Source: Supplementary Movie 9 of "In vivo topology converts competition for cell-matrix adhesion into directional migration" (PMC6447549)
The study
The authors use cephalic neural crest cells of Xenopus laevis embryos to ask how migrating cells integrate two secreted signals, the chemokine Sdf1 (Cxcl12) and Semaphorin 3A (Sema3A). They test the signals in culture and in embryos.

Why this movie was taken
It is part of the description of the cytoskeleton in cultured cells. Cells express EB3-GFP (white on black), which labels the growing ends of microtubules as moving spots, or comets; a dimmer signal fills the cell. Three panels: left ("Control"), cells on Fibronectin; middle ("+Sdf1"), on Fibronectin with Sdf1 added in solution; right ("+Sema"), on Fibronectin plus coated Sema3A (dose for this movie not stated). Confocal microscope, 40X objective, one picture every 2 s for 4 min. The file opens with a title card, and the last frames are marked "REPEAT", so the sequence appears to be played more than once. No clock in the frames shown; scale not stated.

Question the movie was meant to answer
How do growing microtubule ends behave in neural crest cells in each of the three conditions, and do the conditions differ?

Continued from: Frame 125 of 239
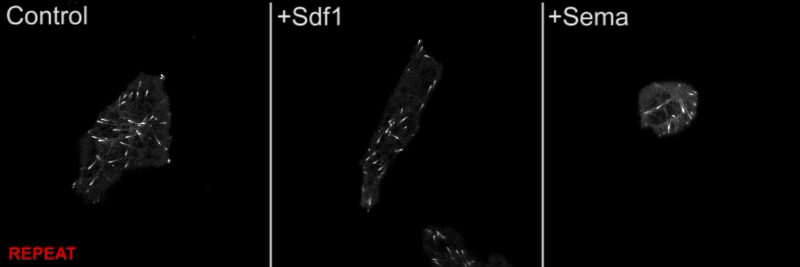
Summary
Neural crest microtubules grow outward from a central focus, probably the centrosome, and EB3-GFP marks only the ends growing at that moment. Times assume one picture per 2 s from frame 2.

The spread control cell starts with a broad radial array. Its comets later alternate between the upper lobe and the tapering extension (about 54–230 s) as it loses about a third of its area and about half its comets, perhaps partly from bleaching.

The elongated Sdf1 cell sends ends along its axis toward both tips throughout. Over 4 min it shifts by about a fifth of its length, lower end first, with little shortening.

The small, round Sema3A cell keeps growing microtubules. From about 8 s a bulge travels round its margin, mostly in one direction, reaching the upper margin about once a minute (near 14, 76, 132 and 186 s). Its peripheral comets thin out at about 115–120 s, leaving a bright focus that then sends out new ones.

Edges often expand before comets arrive, so microtubules often follow available space. The sequence restarts at frame 121, so the replay is not independent evidence.

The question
For growth speed, the cells shown do not differ. Plus ends grow in all three conditions, and tracked comets have nearly the same median speed: the Sdf1 and Sema3A cells are within about 5% of the control (129, 85 and 184 runs), assuming equal magnification. A 25% change would have been detected. The distance covered per tracked run is also the same in the control and Sema3A cells, and somewhat longer in the Sdf1 cell. This agrees with the authors' caption that Sema3A does not affect microtubule polymerisation.

Arrangement does differ. About 88% of runs lie within 30° of the long axis in the Sdf1 cell, against 45% in the control and 34% in the round Sema3A cell. This tracks cell shape: the Sdf1 neighbour is not axial (18%), which argues against a simple Sdf1 effect. Most runs point outward in every cell. Waves of growth and edge loss occur in more than one condition. With one or two cells per condition, the movie cannot exclude small effects or show whether Sema3A makes microtubules more or less stable.

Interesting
First, the Sema3A cell's bulge circles its margin (frames 6–28, brokenly 36–60, then 60–107) and fills with haze before comets arrive. Its front moves about four times faster than comets grow, so plus ends cannot lead it. This resembles circus blebbing, and in the study's F-actin movie another Sema3A cell pushes smooth lobes beyond its bright cortex. It is not unique to Sema3A: lobes slide along the Sdf1 cell's flank at a similar pace (frames 19–28), and the control bulges too (frames 119–120). Weak adhesion may merely let it run unchecked. I am confident of the movement, less of the mechanism. Imaging membrane and F-actin together, inhibiting myosin II, and comparing poorly adherent cells without Sema3A would test it.

Second, the Sema3A cell's periphery goes quiet and its focus then fires comets (frames 52–113). Nucleation or regrowth could be synchronised, but focus and chance remain possible, and the control also has a lull and recovery (frames 98–116). Confidence is low. Volumetric imaging with a centrosome marker, counting comet births in many cells, would show whether bursts exceed chance.

Third, some ends vanish at the margin, some persist at corners (frames 105–117, 125), and one may turn back over the probable nucleus (frames 86–102). Local capture or deflection could explain this. Confidence is low, especially for the turn. Imaging whole microtubules with an adhesion marker, then disrupting adhesions or CLASP, would test it.

